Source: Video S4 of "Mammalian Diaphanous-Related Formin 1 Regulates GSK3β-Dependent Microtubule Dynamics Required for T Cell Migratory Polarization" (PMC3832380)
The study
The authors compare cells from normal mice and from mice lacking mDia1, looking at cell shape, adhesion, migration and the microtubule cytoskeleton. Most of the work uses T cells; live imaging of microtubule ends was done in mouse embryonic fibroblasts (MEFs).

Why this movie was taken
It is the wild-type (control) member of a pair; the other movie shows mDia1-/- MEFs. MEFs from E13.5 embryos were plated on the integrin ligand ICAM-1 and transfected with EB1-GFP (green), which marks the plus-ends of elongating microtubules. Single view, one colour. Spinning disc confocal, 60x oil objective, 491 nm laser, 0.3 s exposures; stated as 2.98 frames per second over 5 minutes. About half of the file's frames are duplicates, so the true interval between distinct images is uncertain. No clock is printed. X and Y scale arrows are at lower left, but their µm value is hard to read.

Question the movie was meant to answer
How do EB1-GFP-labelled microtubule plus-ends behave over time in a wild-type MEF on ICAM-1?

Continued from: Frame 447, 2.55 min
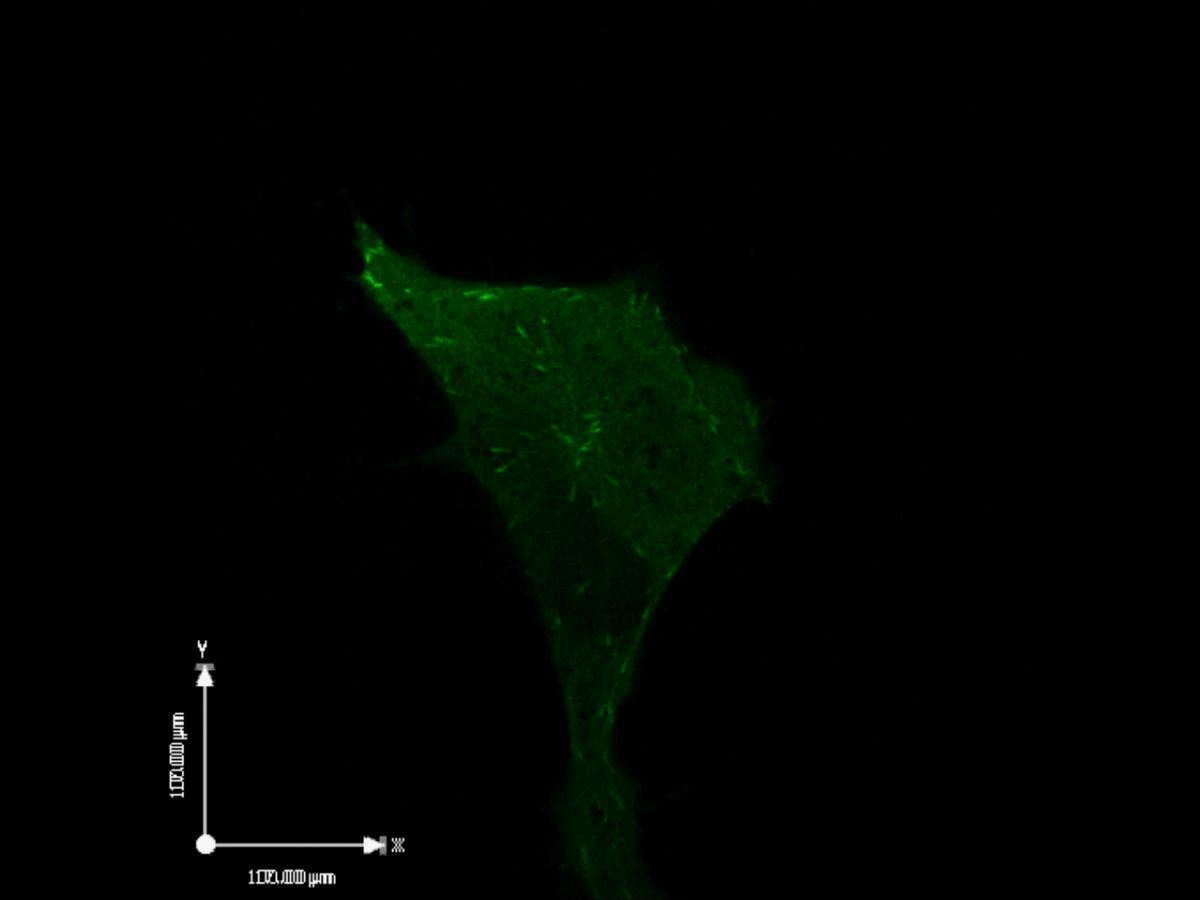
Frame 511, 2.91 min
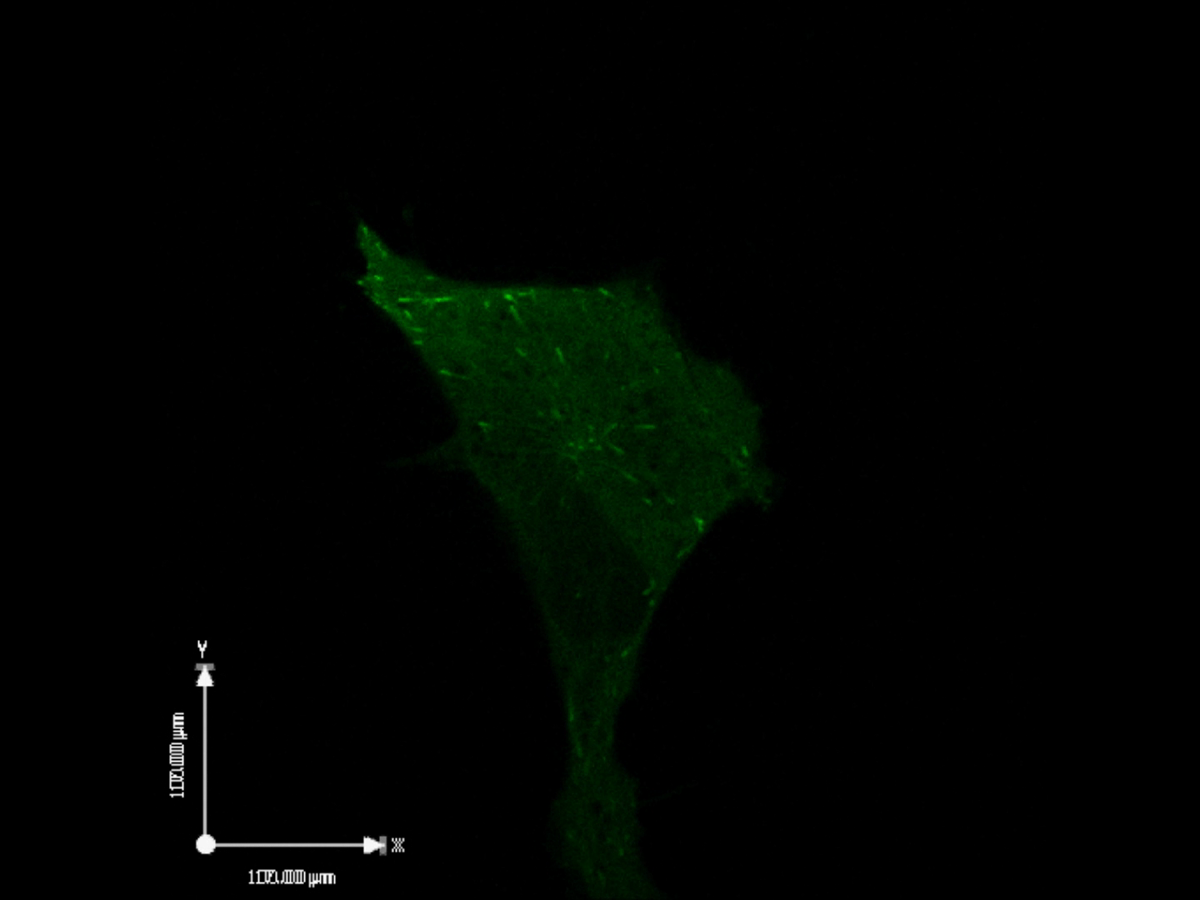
Microtubules are growing from the centrosome toward the upper margin in single file, so successive ends share a route as well as an origin. Several EB1 tips line up along one path and climb it with modest sideways spread. The leaders reach the margin while others are still crossing the interior. Tips following older microtubules would explain this, but those older microtubules are unseen. The centrosome stays crowded throughout, with about eight bright tips close to it against five or six over most of the earlier minutes, so it keeps feeding this route over these seconds instead of emptying and refilling.

Along the margin, bright comets keep sliding toward the upper process, ending as two long signals almost end to end. The EB1 lining its concave side breaks up, while comets arrive steeply at the edge below. One EB1 spot now sits at the end of the retracted basal stub, and the distal process has nearly stopped shortening; growing ends can evidently enter a retracted protrusion without quickly rebuilding it.

The two tips approaching the lateral spike fade before clearly entering it, probably through pause or catastrophe. At the concave edge below the ruffled lobe, arriving ends become bright, and one appears bent.

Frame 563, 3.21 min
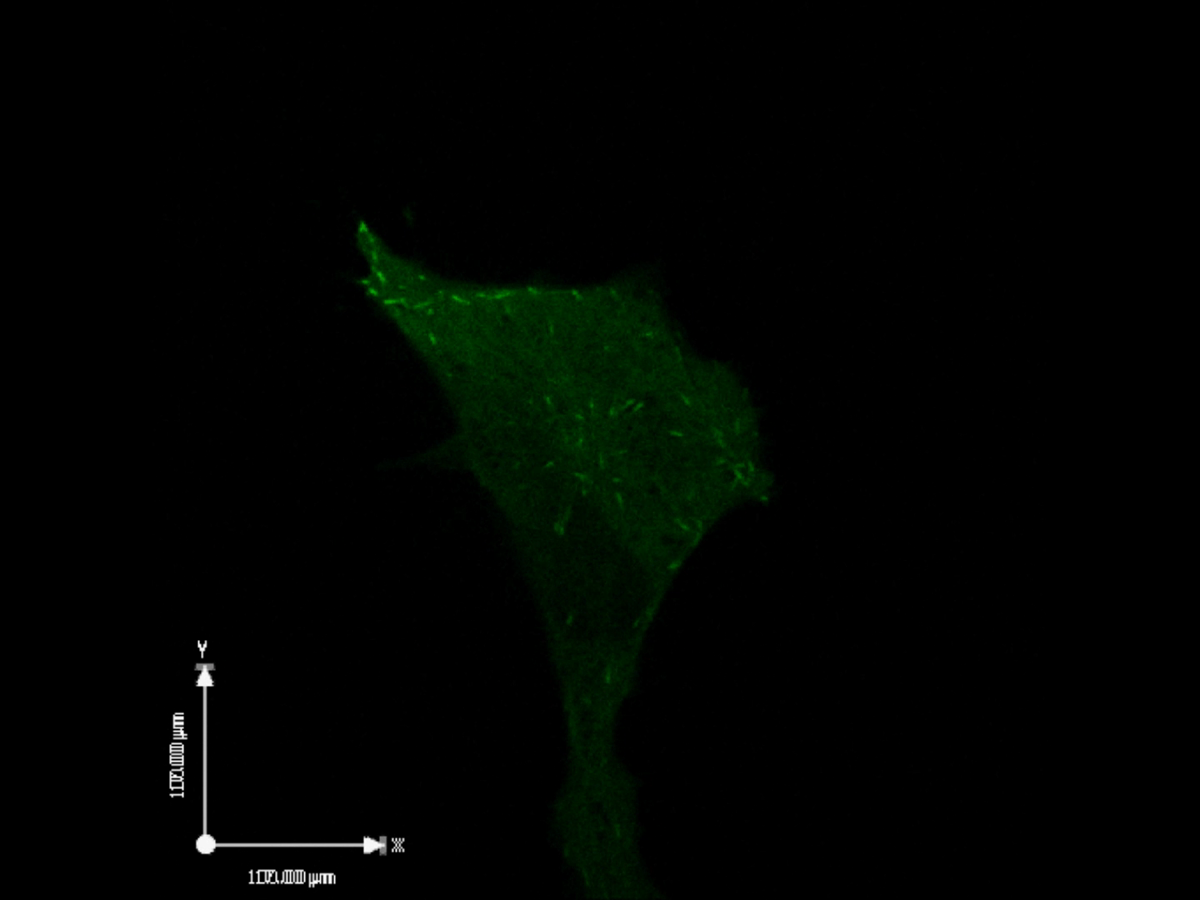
The dense cluster of EB1 tips at the centrosome opens into a wider starburst over this interval, as expected if many microtubules began or resumed growth nearly together. This strengthens the case for uneven initiation or regrowth. One pair advances only slowly toward the dimmer region beside the centrosome, probably the nucleus, and ends as a looped signal. These tips may be bending against an obstacle, although two neighbouring ends could look the same.

A tip that had been climbing the single-file route keeps its comet across much of the interior, then dims short of the upper margin, so a shared track does not guarantee arrival. At that margin, the long signals break up and a new row of comets replaces them, sliding into the upper process. EB1 gathers at the distal tip of the process, yet the outline barely changes.

Delivery also shifts between edges: the steep arrivals on the concave side mostly fade, while comets fill the ruffled lobe and crowd into its lower corner.

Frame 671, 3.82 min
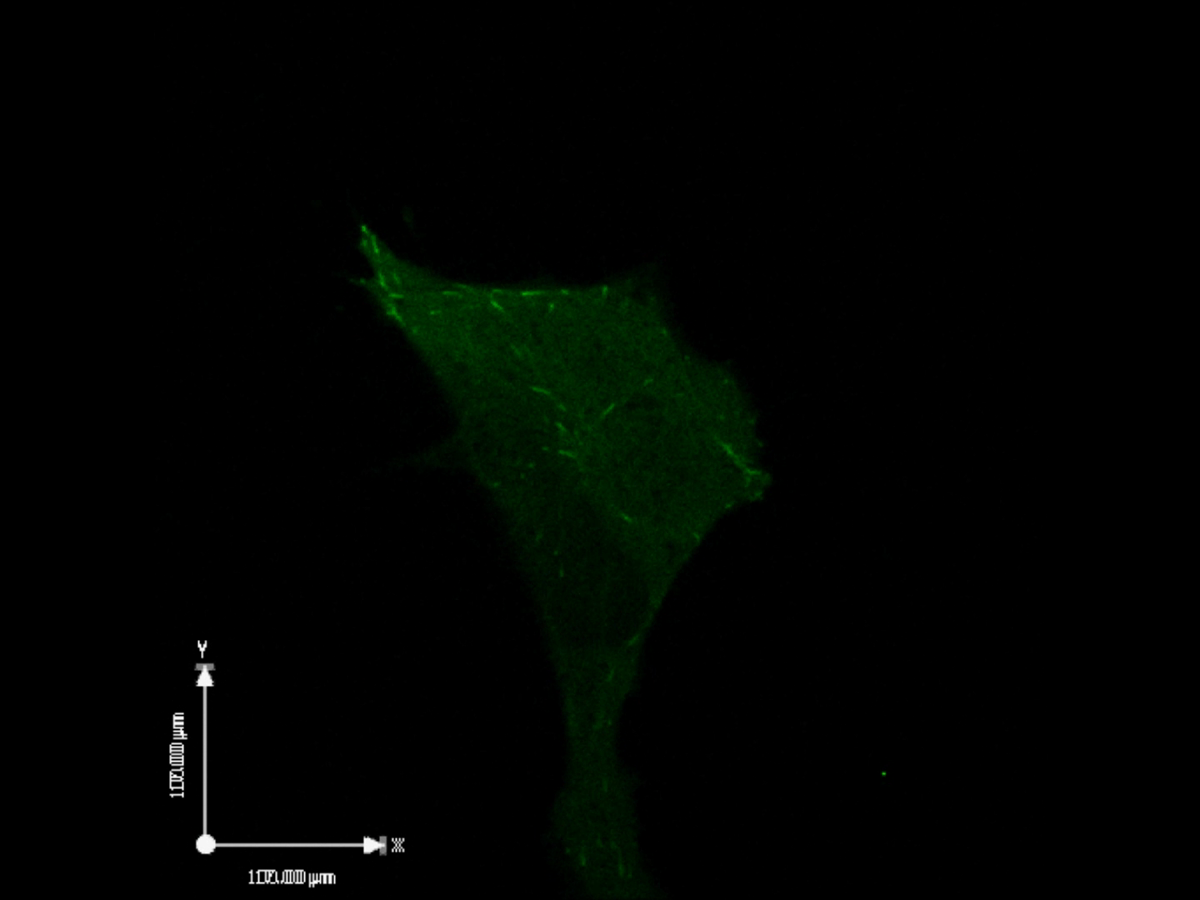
The centrosome crowds with microtubule ends again, but fewer of them travel far this time. The earlier starburst spreads and thins, then a compact rosette of short EB1 comets forms at the same centre, where visible tips roughly double from about four to nine. Some open into longer, outward-pointing comets, but many dim near the centre and the numbers further out do not rise in step. Early pause or catastrophe would explain this, as would leaving the focal plane. One leading group heading for the upper margin also advances only a little, splays into a V and dims in mid-interior.

The looped signal beside the probable nucleus separates into two side-by-side tips, which favours two neighbouring microtubules over one bent end. Both dim, but one brightens again, or a follower takes over its line, and grows on across the dim region, so the nucleus is at most a temporary obstacle.

In the ruffled lobe, scattered comets give way to a long, nearly continuous line into its lower corner, suggesting that successive tips now share a track. EB1 also gathers along the concave edge below the basal spike, while that spike's thread lengthens slightly.

The distal process nonetheless narrows and draws back a little, with a faint thread beyond it that may be a retraction fibre. The lateral spike keeps its length without a bright comet. Both fit local adhesion or contractility setting protrusion length, though neither is labelled.

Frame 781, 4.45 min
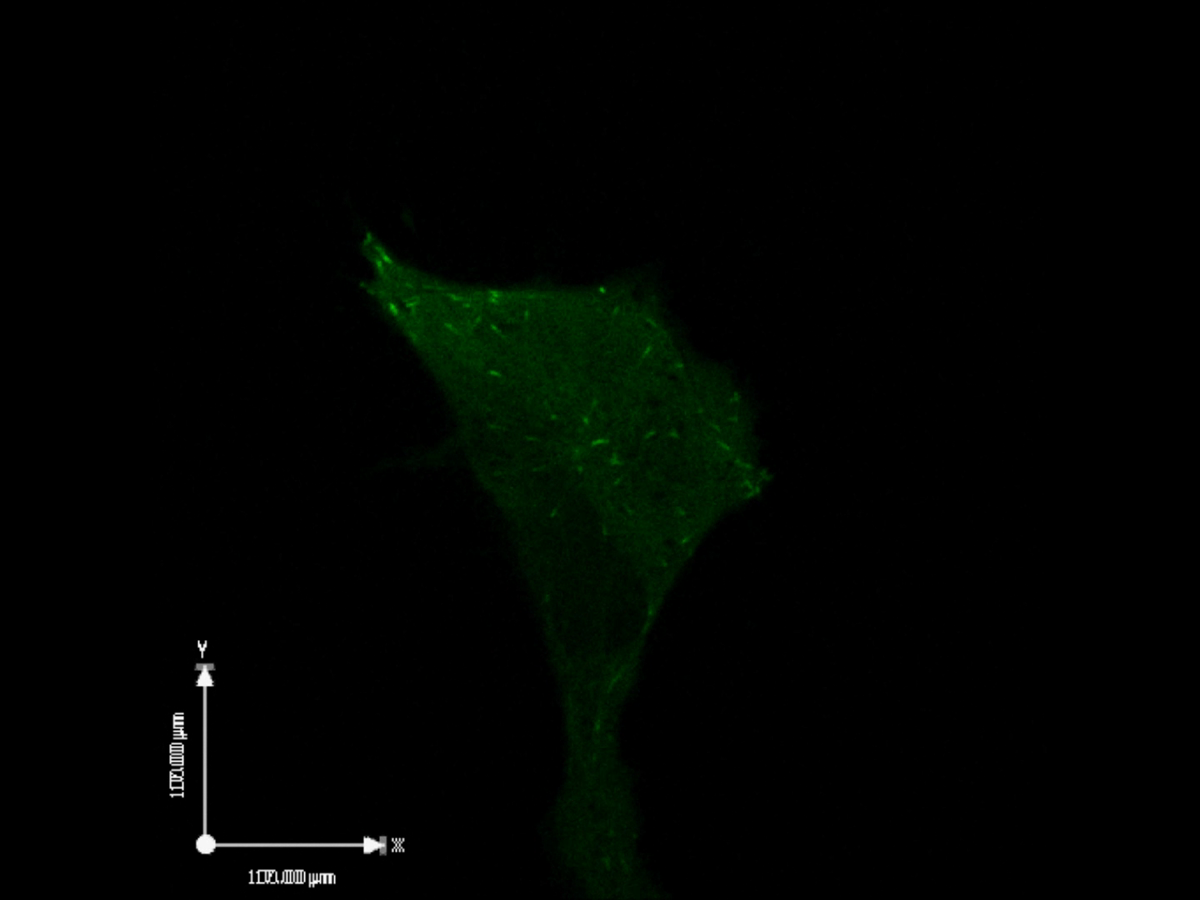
The centrosome releases another, weaker group of microtubule ends. EB1 comets crowd beside it, open within seconds into a radial starburst, then thin to one of the sparsest moments so far before a few bright tips reappear. The crowding is only a little above the usual level this time, so emergence is uneven but a rhythm is not shown.

Halfway to the upper process, EB1 behaves differently: an oblique signal lingers at almost one place, briefly forks and fades, then brightens again and moves on toward the upper margin. A second tip, nearer the centrosome, also creeps forward, dims and brightens again while tips elsewhere advance freely. Probably single microtubules stall and resume there, though several ends crossing or deflecting at the same spot would look similar.

Along the upper margin, comets form long end-to-end lines that later give way to shorter, differently angled ones, while the ruffled lobe's continuous line also breaks into scattered tips. These shared routes are therefore used transiently.

The distal process draws back slightly. The basal spike's faint thread first lengthens until about 4.1 min, then pulls back within seconds despite EB1 close to its base, a second extension and withdrawal that again suggests local adhesion or actomyosin control, both unlabelled. The lateral spike persists and broadens without bright comets.

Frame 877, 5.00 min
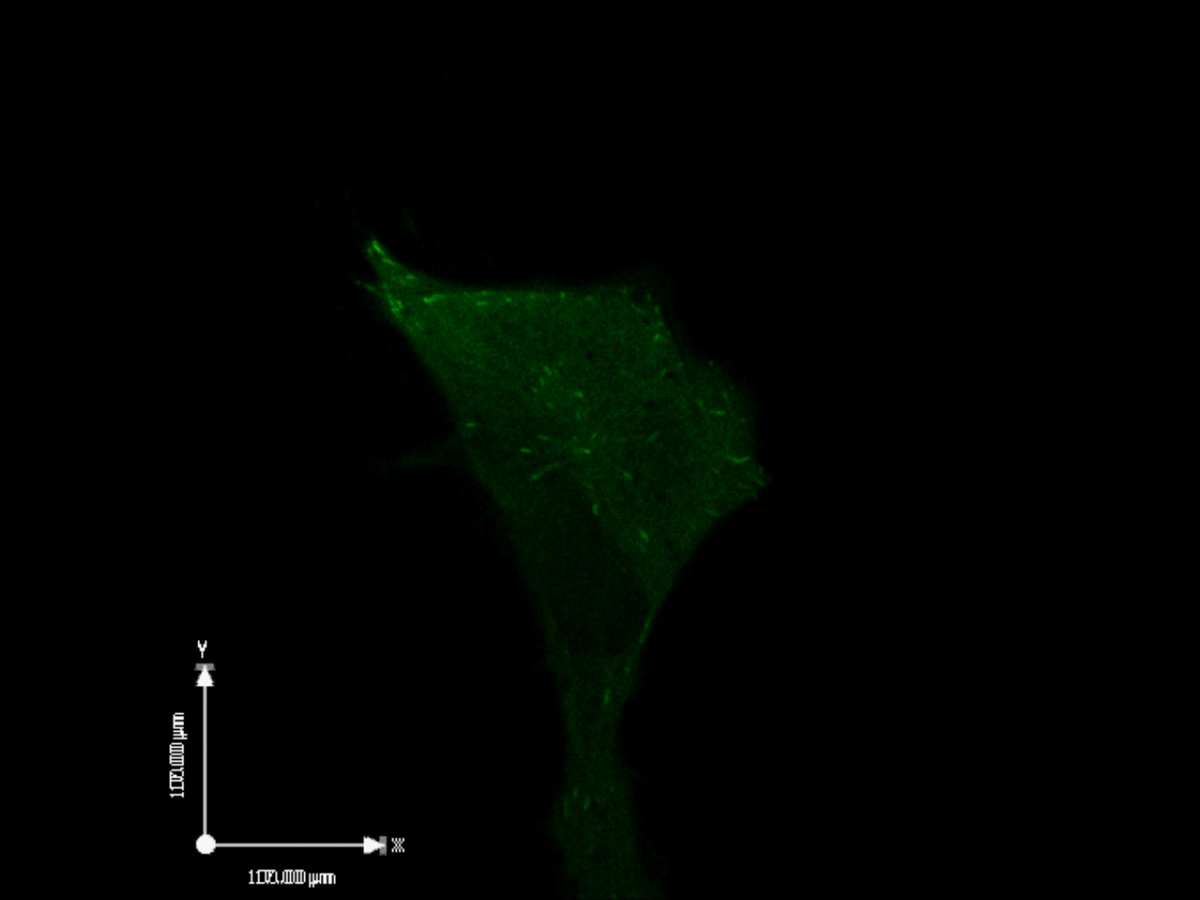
Microtubules that climb steeply to the upper margin mostly lose EB1 there, while a separate set grows along the edge. In a row of EB1 tips rising nearly end-on, one fades before arrival, another reaches the edge, stays end-on and dims, and an oblique one fades where it meets the margin. At least one comet has a hooked shape beside the edge and then slides along it, so turning still occurs. Comets already parallel to the margin keep advancing toward the upper process, which is why the series ends with a bright line leading into it. Steep arrivals probably paused or underwent catastrophe against the membrane, though leaving focus would look similar.

Inside the cell, another starburst opens from the centrosome, but some ends between it and the margin make little headway. Their curved EB1 signals cluster in almost the same area, briefly forming a loop, while neighbouring tips move on. Earlier tips also faltered in mid-interior, so an unlabelled obstacle is possible, though bending or crossing microtubules would look similar.

The distal process draws back slightly and narrows with EB1 still at its end, while the basal spike stays short with only small fluctuations, although comets reach its base. Continued delivery therefore does not rebuild either, and local actin or adhesion probably limits them. A few comets also reach beyond the neck of the tapering process. This control thus shows repeated outward growth and edge alignment; mDia1's contribution requires the mutant comparison.

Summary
In this spread wild-type fibroblast, microtubules grow outward from a probable centrosome, and EB1-GFP marks each end only while it is adding tubulin. About 96% of the interior tips that could be tracked moved away from this centre. Comets radiate from it throughout, but unevenly: tips crowd close to it at about 2.6–3.0 and 3.5–3.8 min, and the surrounding array is fullest near 0.4, 2.05, 3.1 and 4.75 min.

Many ends cross the interior on fairly straight paths. At the periphery some fade, probably through pause or catastrophe, while others turn along the edge. A steep tip bends over onto the upper margin before 0.86 min, and a hairpin seen at 2.09 min opens into a comet that follows the concave edge into the upper process. Along the upper margin, comets keep sliding toward that process.

The upper process shortened and narrowed over five minutes: about three-quarters of the shortening came before about 2.9 min, followed by a lull and then slower withdrawal from about 3.7 min, even with growing ends crowded at its tip (3.21, 5.00 min). Its basal spike retracted near 2.5 min, partly regrew until about 4.1 min, then withdrew again and stayed short. Plus-end delivery therefore did not set protrusion length; unlabelled adhesion or actomyosin probably did.

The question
The movie answers the question partly. Wild-type plus-ends on ICAM-1 grow radially, often persistently, and reach most of the periphery. Some ends stop or fade, in the interior as well as at edges; others turn and grow along the margin, repeatedly reusing routes. The radial array is clearest near 0.4, 2.05, 3.1 and 4.75 min, margin alignment at 0.86, 2.09 and 5.00 min, and turning in the intervals ending at 0.86 and 2.55 min. Near 5.00 min most steep arrivals fade instead of turning.

The movie cannot give reliable speeds. If its scale arrow is 17 µm, like the arrow of the same drawn length in the mutant movie, tracked tips advance at a median of about 0.14 µm/s on the labelled times, but about 0.28 µm/s if distinct images are 0.34 s apart. The one mutant cell, timed by its own clock, gives about 0.17 µm/s, so the comparison could go either way. Shrinkage is invisible to EB1, and fading could also mean leaving the focal plane. One cell sets a baseline only; mDia1's role requires more cells and a verified interval.

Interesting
1. *The upper process retracts while growing plus-ends occupy its tip* (compare 0.00, 3.21 and 5.00 min). Microtubules may be insufficient to hold it against contractility or failing adhesion. I am confident of the coincidence, not the cause. Imaging EB1 with paxillin and F-actin, with myosin inhibition or a change in ICAM-1 density, would test this.

2. *Centrosomal growth is uneven, perhaps in bursts.* Tips close to the centre rise from about five to about nine near 2.6–3.0 and 3.5–3.8 min; the first crowd spreads outward near 3.1 min, whereas many of the second dim near the centre. Over the whole movie the counts vary no more than chance would allow, so confidence in synchronised nucleation or regrowth is low. Counting comets in z-stacks at a verified interval, with a γ-tubulin marker, would show whether the bursts exceed chance.

3. *Successive ends share routes, and some stall in the interior* (near 3.2, 3.9–4.4 and 5.00 min). Older microtubules or actin cables may guide them, and organelles may obstruct them. At the probable nucleus, growth on one line dims and then continues across it, so that obstacle would be temporary. I am fairly confident of route sharing, less so of obstacles. Labelling tubulin, actin and nucleus together, then depolymerising actin, would separate these explanations.

